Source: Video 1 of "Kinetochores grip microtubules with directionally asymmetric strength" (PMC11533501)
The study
The authors assemble individual budding yeast kinetochores outside cells, on single centromeric DNAs tethered to a passivated coverslip through biotin-avidin and incubated with whole-cell yeast lysate. They test how these kinetochores attach to microtubules.

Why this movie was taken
It is part of the basic description of microtubule capture. There are no living cells in view. The lysate (from a strain with GFP-tagged Ndc80 and phosphomimetic Dsn1-2D) was washed away, taxol-stabilized microtubules were added for 15 min, and unbound ones were washed out. Cyan is Ndc80-GFP, an outer, microtubule-binding kinetochore protein; magenta is the far-red-labelled microtubule. No motors or ATP were added. Imaging is TIRF, which excites only fluorophores close to the coverslip. Single panel, one frame every 500 ms; 196 frames, so about 98 s if every acquired frame is kept. No clock or scale bar is shown.

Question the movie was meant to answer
Where along its length is the microtubule held relative to the Ndc80-GFP spot, and how, if at all, does the filament move over time?

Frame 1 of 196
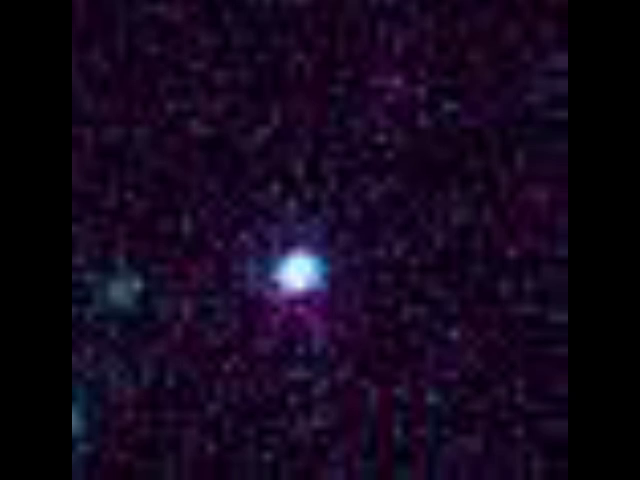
A single yeast kinetochore, assembled on a tethered centromeric DNA, appears to be holding a microtubule here. In the cell, the centromeric nucleosome and inner proteins recruit the MIND complex, which contains Dsn1. MIND in turn carries several Ndc80 complexes, whose outer heads bind the microtubule lattice; in budding yeast one kinetochore normally holds one microtubule, near its plus end. The Dsn1-2D mutation mimics Aurora B phosphorylation and is known to enrich outer kinetochore proteins in such assemblies [PMC6097842]. Taxol prevents most growth and shortening, and without added motors or ATP, any movement should be mainly thermal. The test is therefore geometric: a filament gripped along its side should show an arm on each side of Ndc80 when it lies flat, whereas one held by its end should show only one. Swinging alone would not separate them, because the side-bound filament in this study's companion movie also swings through all headings.

At this moment the Ndc80-GFP forms one compact, bright spot, consistent with many Ndc80 copies at one site, and the microtubule signal overlaps it, with a faint extension to one side. No long filament is resolved. The microtubule may be short, or much of it may point away from the coverslip, beyond TIRF excitation; one frame cannot separate these or establish end-on binding. A dimmer Ndc80 spot nearby has no clear microtubule, so it is probably an unoccupied or less complete assembly.

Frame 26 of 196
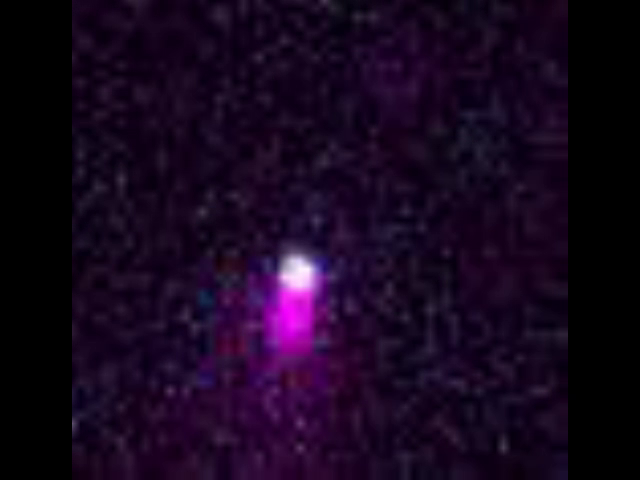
The kinetochore keeps hold of its microtubule while the filament tips toward the coverslip, as expected if it is held at or very near one end. For about the first 8 s the microtubule signal beside the Ndc80-GFP spot stays weak and fluctuates. Within the next 4 s it brightens, first as a broad blur and then as a short rod extending from one side of the spot only, while Ndc80 stays in place. Growth is unlikely, because the filament is taxol-stabilized and unbound microtubules were washed out. More probably, thermal motion swings an upright filament down into the evanescent field, with Ndc80 as the pivot. The fainter haze beyond the rod may be the distal part, still higher up or moving during the exposure.

This favours the earlier "pointing away" reading, although side binding close to the tip would look the same. The dim neighbouring Ndc80 spot was lost within 2 s, through bleaching or detachment.

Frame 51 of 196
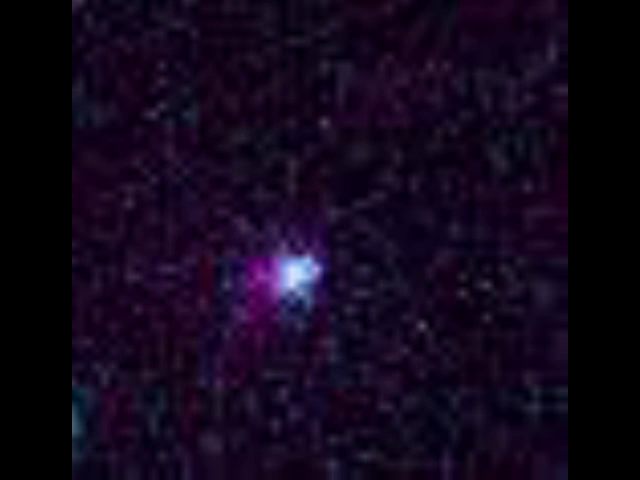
The microtubule swivels about the kinetochore, as a stiff rod should if it is held near one end by a flexible link. Within about 4 s of the last view it dims, then reappears as a longer rod angled to one side. Over the next 2.5 s it swings roughly 50° to the other side, then keeps turning as it fades to a faint trace beside the Ndc80-GFP, which stays put. The reversal argues against directed transport and fits thermal motion.

Taxol microtubules hardly bend over such short lengths, so the hinge is probably in the linkage: the jointed Ndc80 complexes, the inner kinetochore or the DNA tether. The apparent length rises and falls within seconds, too reversibly for growth or bleaching; tilting out of the evanescent field explains it better. No arm appears on the far side of Ndc80, which weakens a mid-lattice grip. The present dimness is probably lift-off rather than release, but only a return of the rod would show that.

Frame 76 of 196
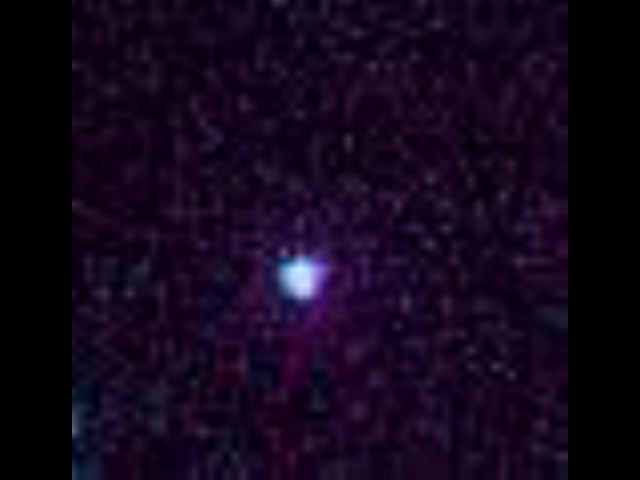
The kinetochore most likely kept its microtubule through the dim phase, because the filament's signal returns at the same Ndc80-GFP spot. For about 6 s little microtubule signal remains there, as expected if the rod stands steeply and only its attached end reaches the evanescent field. It strengthens to one side by about 8.5 s. Near 10.5 s it brightens over the Ndc80 spot and spreads below it as a broad blur, then fades within 2 s to a faint trace on the other side. Ndc80 barely moves.

Photobleaching cannot explain this recovery, and capture of a new filament is less likely after the washout. The blur is probably a partly lowered rod sweeping through several angles during the exposure. No clear straight rod forms, so this supports retention and a flexible hinge near one end, but doesn't pinpoint the grip or show which end is held.

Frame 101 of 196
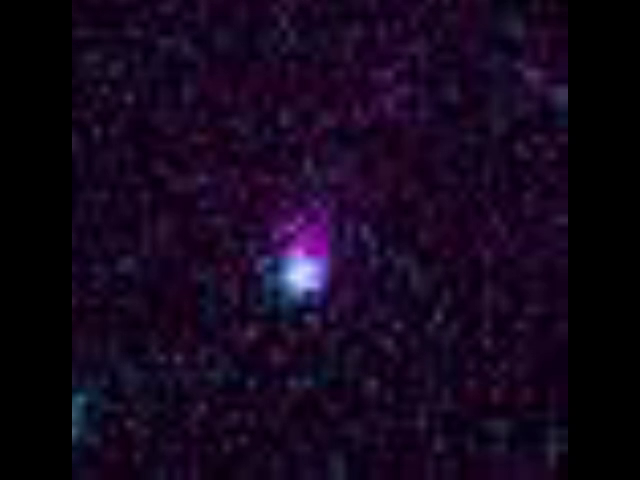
The kinetochore still holds its microtubule, and the filament has crossed over: it now leans out on the side opposite every clear rod seen so far, including the swinging rod at about 15-21 s of the movie. For about 4 s the filament's signal falls until the spot is almost pure Ndc80-GFP, probably because the rod stands steeply. By about 6.5 s it returns on the new side, strengthens over the next 1-2 s, and keeps roughly the same direction for the final 4 s despite brief dimming. No rod passes through the sideways headings in between, so the filament probably tipped over the top while upright. The signal is strongest beside Ndc80 and fades outward, as expected if the attached end sits lowest in the evanescent field and the rest slopes upward.

Ndc80 complexes sliding along a side-bound lattice could also shift the arm from one side to the other, but a flat, two-armed rod should then show between, and none does. Pivoting near an end fits better. A faint microtubule patch farther off has stayed in place since the start, even when the rod pointed the opposite way, so it is almost certainly a separate filament.

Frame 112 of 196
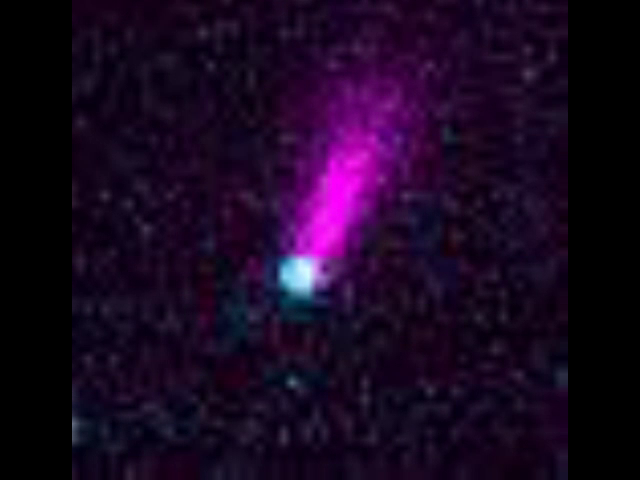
The kinetochore now shows its grip most clearly: the microtubule tips well down toward the coverslip, as one straight rod with Ndc80-GFP at its base. For the first second it remains a short stub. By 3 s it is a long rod that has also swung about 25° to one side; it shortens to a stub-like rod at 4 s and turns partly back, then re-extends to its brightest and longest so far by 5.5 s. A stabilized filament cannot grow, shrink and regrow this fast, so thermal tilting through the shallow evanescent field still explains it best.

The rod's haze widens away from Ndc80, as expected if the near end is pinned and the free end wobbles most. Even at this lowest tilt no arm appears beyond Ndc80, which strengthens attachment at or very near one end, though a side grip close to the tip and the end's polarity remain unresolved. The rod now reaches the faint patch I called a separate filament; that patch was already there when the rod pointed the other way, so some of the outermost haze may not belong to this rod.

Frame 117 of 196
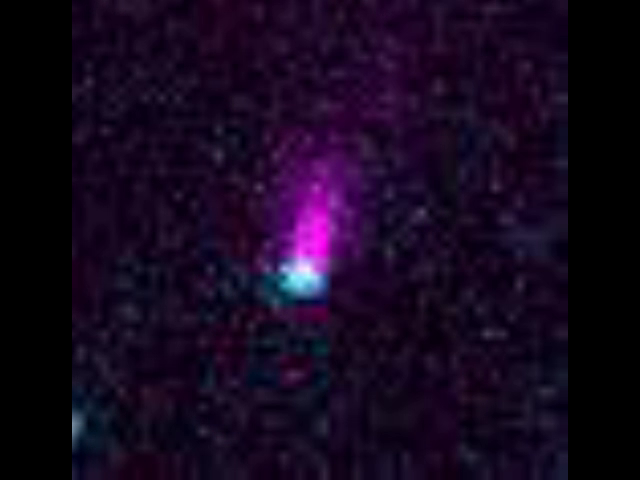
The kinetochore lets its microtubule rock up and down several times in 2.5 s while keeping hold of its base. The filament reaches its longest and brightest within 0.5 s, almost to the edge of view. It then shortens over the next second, extends again by 2 s, and is a much shorter rod at 2.5 s. The distal part is lost and regained while the segment beside Ndc80-GFP stays bright, as expected if the free end lifts out of the evanescent field around a low, fixed base; bleaching or release would not reverse like this.

The rod also rocks sideways: it turns about 10°, swings most of the way back, then turns again to end roughly 10° from where it began. A reversal within a second fits thermal motion about a compliant link. Even at its fullest extent the microtubule lies on only one side of Ndc80, further weakening a mid-lattice grip. Ndc80 heads clustered on the side wall very near the tip remain possible, and nothing here reveals whether the held end is plus or minus.

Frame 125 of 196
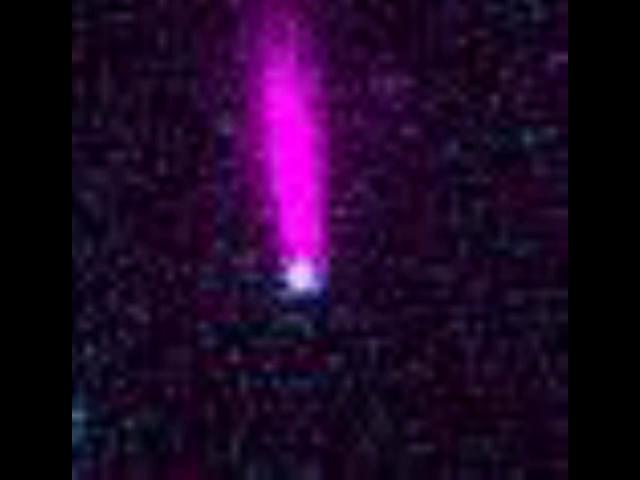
The kinetochore holds on while its microtubule swings across to a new direction and then drops to lie much flatter along the coverslip. Over the first second the filament shrinks to a faint stub beside Ndc80-GFP, as expected if it steepens. It then turns about 20-25° past its former line, lengthens moderately by 3.5 s, and in the last 0.5 s becomes a long, bright rod reaching the edge of view. Tubulin addition could not extend it this fast, so an already long filament has probably fallen through the evanescent field. Its signal stays strong far from Ndc80, which suggests a low tilt, though the bright core may be saturated.

Ndc80 sits right at the rod's base, with no arm opposite, strengthening the case for a grip at or very near one end. The faint distant patch remains visible while the rod points elsewhere, as a separate filament should.

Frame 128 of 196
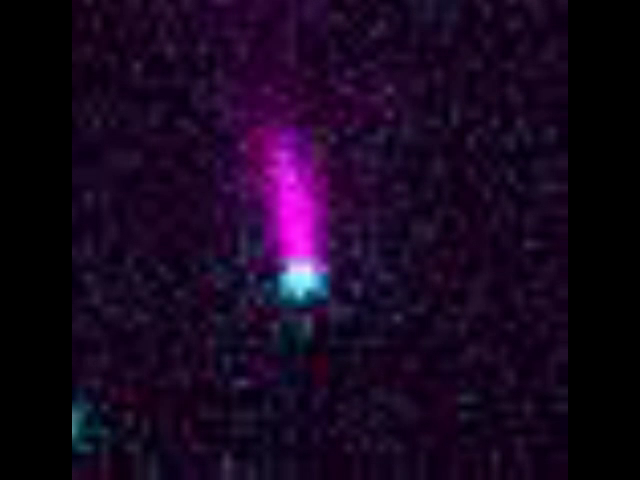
The kinetochore lets its microtubule sink a little further toward the coverslip and then lift away, all within 1.5 s, without losing its base. At 0.5 s the filament is bright right to the edge of view, so the previous view, which I took as lying much flatter, had not yet reached its lowest tilt. By 1 s the distal part is fading, and by 1.5 s only about half the visible length remains bright.

A faint haze persists beyond that bright segment, as expected if the distal lattice is still there but higher in the evanescent field; breakage or rapid shortening would not readily explain it. TIRF fields are typically only 100-200 nm deep, so a few degrees of tilt could hide the far part of a micrometre-long rod. The sideways rock is also only a few degrees.

Ndc80-GFP stays in place at the base, with no opposite arm even at the lowest tilt. This again favours a compliant grip at or very near one end, of unknown polarity.

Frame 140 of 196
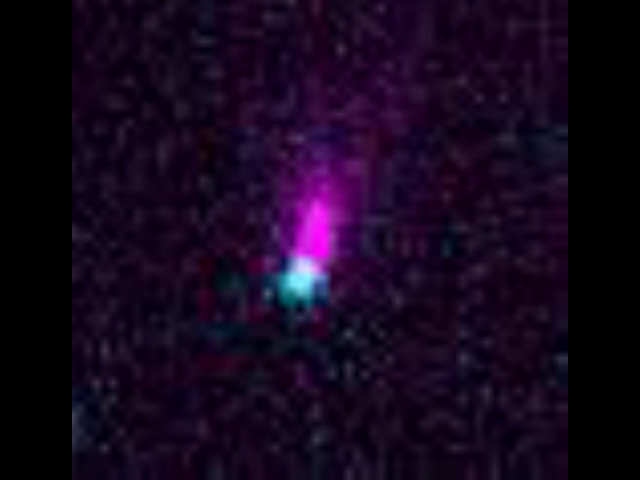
The kinetochore keeps its microtubule through another lift, and the filament comes down on a new heading. Over the first 2 s the visible rod shortens to a stub, while its signal spreads over the Ndc80-GFP spot, as expected if a steepening rod projects onto its own base. It lengthens a little by 2.5-3 s, is almost lost at 4 s, then recovers to a moderate rod by 6 s, having swung roughly 25° across its former line. Even the segment beside Ndc80 dims at the low point, probably because a steep rod keeps only its lowest 100-200 nm lit. Recovery at the same spot argues against release and bleaching.

The turn follows the lift, so the link seems free in both tilt and rotation, with thermal motion still sufficient to explain it. No opposite arm appears, so a grip at or near one end remains the best reading.

A separate Ndc80 spot at the edge of view dims to a minimum near 4.5 s and has begun to recover by 6 s. It also dimmed and recovered earlier, so blinking or a small shift across the edge is likelier than bleaching or detachment; it never showed a clear microtubule here.

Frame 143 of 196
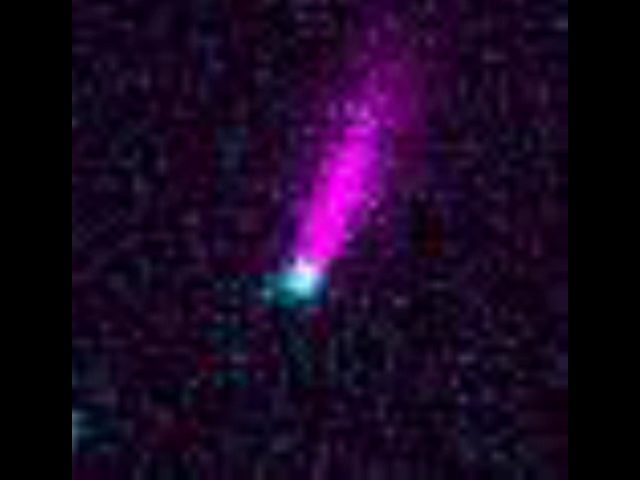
The kinetochore lets its microtubule dip, lift and dip again within 1.5 s, with the base held at Ndc80-GFP throughout. In the first 0.5 s the filament turns roughly 10° and lengthens. By 1 s it is shorter and dimmer with a diffuse outer part, as expected if the free end rises or moves during the exposure. At 1.5 s it is a long rod again, with haze fading outward toward the edge of view, so the distal end probably still slopes upward.

The heading barely changes during the last two steps while the visible length changes greatly, so tilt can vary without much rotation. For a rod a few micrometres long, thermal swings of ten degrees or more in half a second are plausible, so no active force is needed. Still no opposite arm appears.

The separate Ndc80 spot at the edge of view keeps regaining signal, as expected of a reversible dimming.

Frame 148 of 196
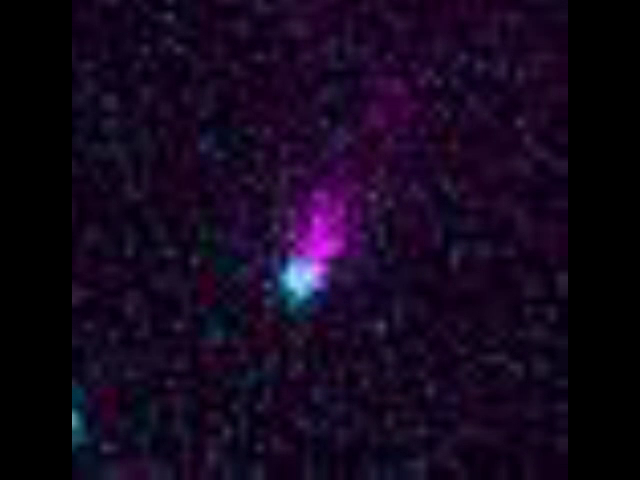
The kinetochore lets its microtubule dip once more and then lift in stages over 2.5 s, keeping its base beside Ndc80-GFP. In the first 0.5 s the filament brightens almost to the edge of view. By 1 s it has lost about half that length, it hovers as a short rod until 2 s, and it ends as a dim stub. If the evanescent depth sets the visible length, a roughly threefold loss means the sine of the tilt rose about threefold, a modest swing for a rod that was nearly flat. The uneven lift fits thermal rocking about a loose link better than steady pulling. No opposite arm is uncovered.

The rod's heading stays within about 5° of the faint distant patch throughout, and the patch remains, unmoved, when the rod has shrunk to a stub. That separate filament therefore probably contributes to the outer haze I assigned to the distal end.

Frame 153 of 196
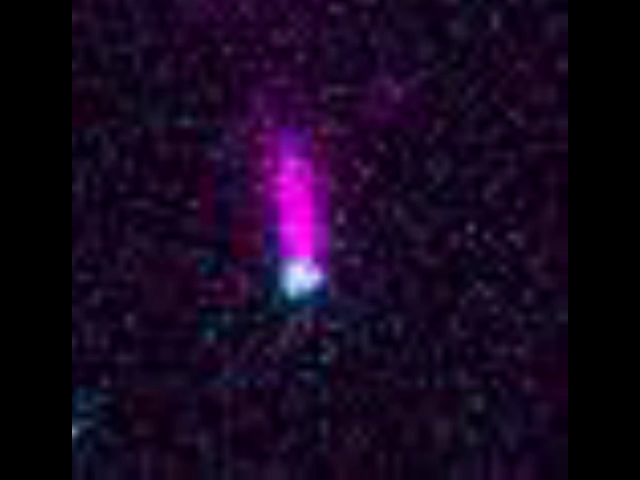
The kinetochore lets its microtubule lift a little further, then swing round and settle toward the coverslip, still held by its base at Ndc80-GFP. For the first second the filament is only a dim, short stub. Over the next 1.5 s it lengthens at every step, ending as a bright, straight rod turned about 25° from its starting line. Thermal motion can produce a short one-way run like this, so it need not be pulled.

Most of the turn comes as the rod emerges from the stub, and it slows as the rod lengthens. That fits a pivot: a steep rod needs little angular motion to change heading, and drag near the glass probably slows a flatter one. A stub's heading is hard to measure, however.

Again no opposite arm appears, favouring a grip at or very near one end, though polarity remains unknown. The faint distant patch stays put while the rod points away, strengthening its reading as a separate filament.

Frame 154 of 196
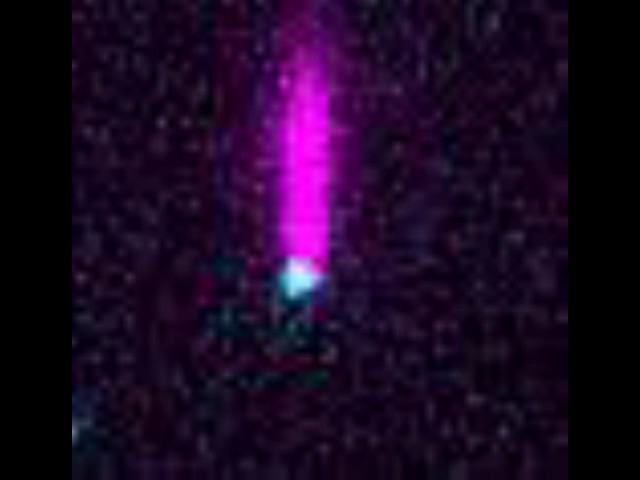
The kinetochore lets its microtubule drop further toward the coverslip within a single 0.5 s step, while the base stays at Ndc80-GFP. The bright part of the filament lengthens about 1.6-fold, and fainter signal now reaches the edge of view. If evanescent depth sets the visible length, the sine of the tilt has fallen by roughly a third, so a few degrees of thermal rocking would probably be enough; tubulin addition could not do this. The outward fade suggests the free end still slopes upward.

The rod turns only about 5-10°, so this step is mostly a change in tilt. With the rod this low, a mid-lattice grip should show a second arm, and none appears.

The faint distant patch keeps its usual faint signal off the rod's line, consistent with a separate filament.

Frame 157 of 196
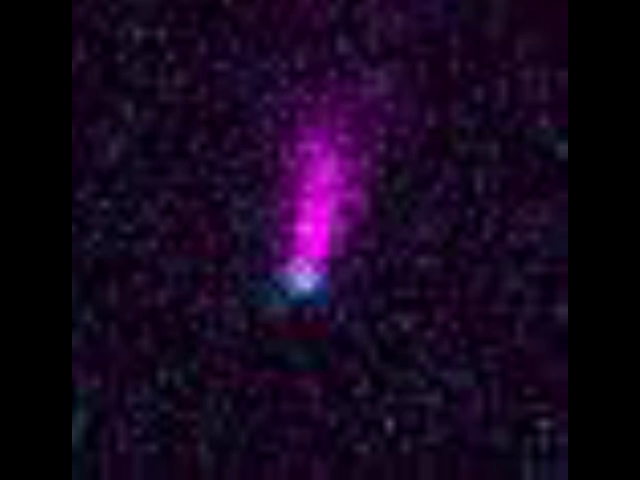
The kinetochore lets its microtubule reach its lowest tilt and then rise again within 1.5 s, while the base stays at Ndc80-GFP. At 0.5 s the filament is bright all the way to the edge of view, which confirms that the lattice continued beyond the fading outer part seen just before. It shortens by 1 s, and by 1.5 s a little under two-thirds of the starting bright length remains, with diffuse haze beyond and a turn of roughly 10°. The distal signal goes first, as expected if the free end lifts around a low pivot.

The filament doesn't stay down even after lying so flat, so it has probably not stuck to the passivated glass, leaving the kinetochore as its only evident anchor. The opposite side of Ndc80 stays empty, again favouring a grip at or very near one end.

The Ndc80-GFP itself dims by about 40% over the same 1.5 s without moving away. GFP blinking, bleaching, or the kinetochore riding up on its DNA tether into weaker excitation could each do this; nothing here separates them, and the grip is not lost.

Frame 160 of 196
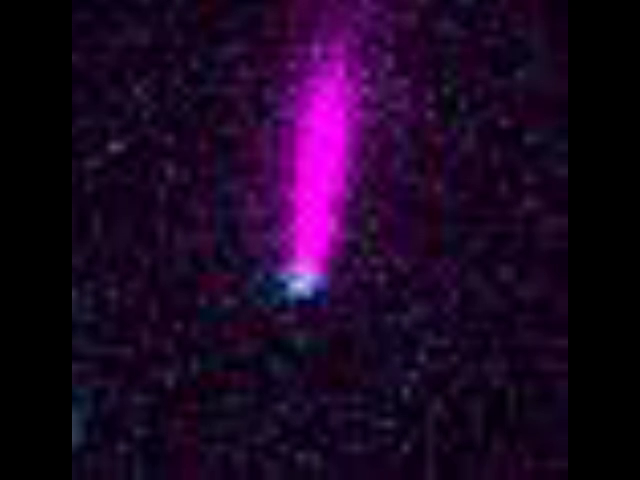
The kinetochore lets its microtubule finish the lift and then fall back toward the coverslip within 1.5 s, keeping its base at Ndc80-GFP. The bright part of the filament first shortens by roughly a third, returns to its starting length by 1 s, then lengthens about 1.6-fold in the last 0.5 s, with haze reaching the edge of view. This reversal, too fast for tubulin exchange on a taxol-stabilized filament, fits thermal tilting in the evanescent field.

The heading changes by only a few degrees, so the motion is almost entirely tilt. That contrasts with the earlier large swings and suggests that the link lets the rod tilt and turn separately rather than along a fixed path. The bright band broadens away from Ndc80 before fading, probably from sideways wobble during the exposure, although saturation may exaggerate the width.

The opposite side of Ndc80 stays empty, so a grip at or very near one end remains favoured, with polarity unknown.

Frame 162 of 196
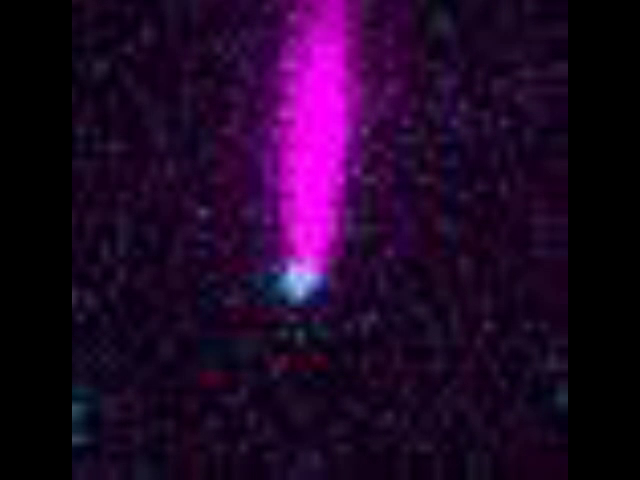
The kinetochore lets its microtubule keep sinking toward the coverslip for another second, with the base still at Ndc80-GFP. The bright part of the filament lengthens only slightly in the first 0.5 s, then reaches the edge of view in the next, continuing the descent seen before. This is the second near-flat dip in about 3.5 s, with a clear lift between them, so the same stabilized lattice is probably moving in and out of the evanescent field, with no sign yet of sticking to the glass.

The heading changes by no more than a few degrees, so this is again almost pure tilt, well within thermal motion. The band also widens close to Ndc80, where a pivoting rod should wobble least, so brightness and saturation probably explain more of the width than the sideways wobble I favoured.

Even this low, the microtubule shows no arm beyond Ndc80, which again argues against a mid-lattice grip but cannot separate a true end-on hold from side binding close to the tip.

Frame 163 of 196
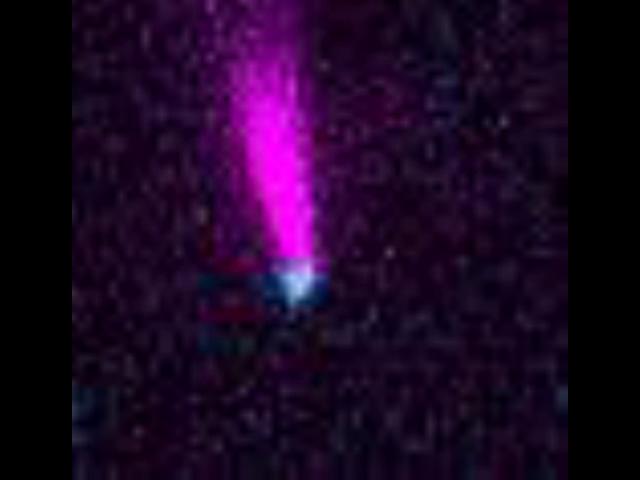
The kinetochore lets its microtubule lift from its second near-flat dip and swing about 15° sideways within a single 0.5 s step, while the base stays at Ndc80-GFP. The bright part of the filament no longer reaches the edge of view, but dimmer signal continues beyond it. The distal lattice is therefore probably still present and only higher in the evanescent field. Leaving the low position a second time also argues against sticking to the glass.

Tilt and heading change together here, unlike the nearly pure tilt of the last few seconds. A link loose in both directions would allow this, and thermal motion can still account for the size of the step.

The filament is narrow beside Ndc80 and broadens outward even as it dims. Saturation cannot easily explain that, so the sideways wobble I played down in the last note probably does contribute, with Ndc80 near the pivot. No opposite arm appears, so a grip at or very near one end remains favoured.

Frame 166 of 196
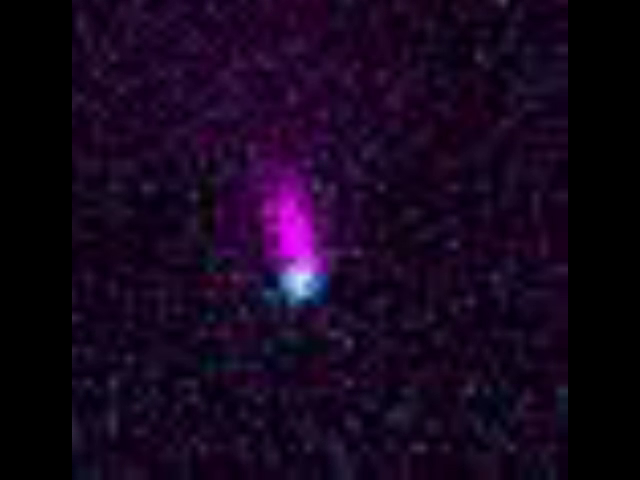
The kinetochore lets its microtubule finish a sideways swing and then lift steadily away from the coverslip over 1.5 s, with the base still at Ndc80-GFP. In the first 0.5 s the filament turns a further 5-10° with little loss of length. It then shortens from its far end in two steps to a little under half its starting bright length, turning back by about the same amount. If evanescent depth sets the visible length, the sine of the tilt has roughly doubled, still a modest thermal swing for a rod that began low. The turn comes first and the lift follows, so tilt and heading separate again after changing together.

The outer part of the microtubule narrows after the first step while staying long and bright. That supports sideways wobble during the exposure as the main cause of the earlier broadening, because a fixed filament width or saturation should have kept it wide. No opposite arm appears, so a grip at or very near one end remains favoured.

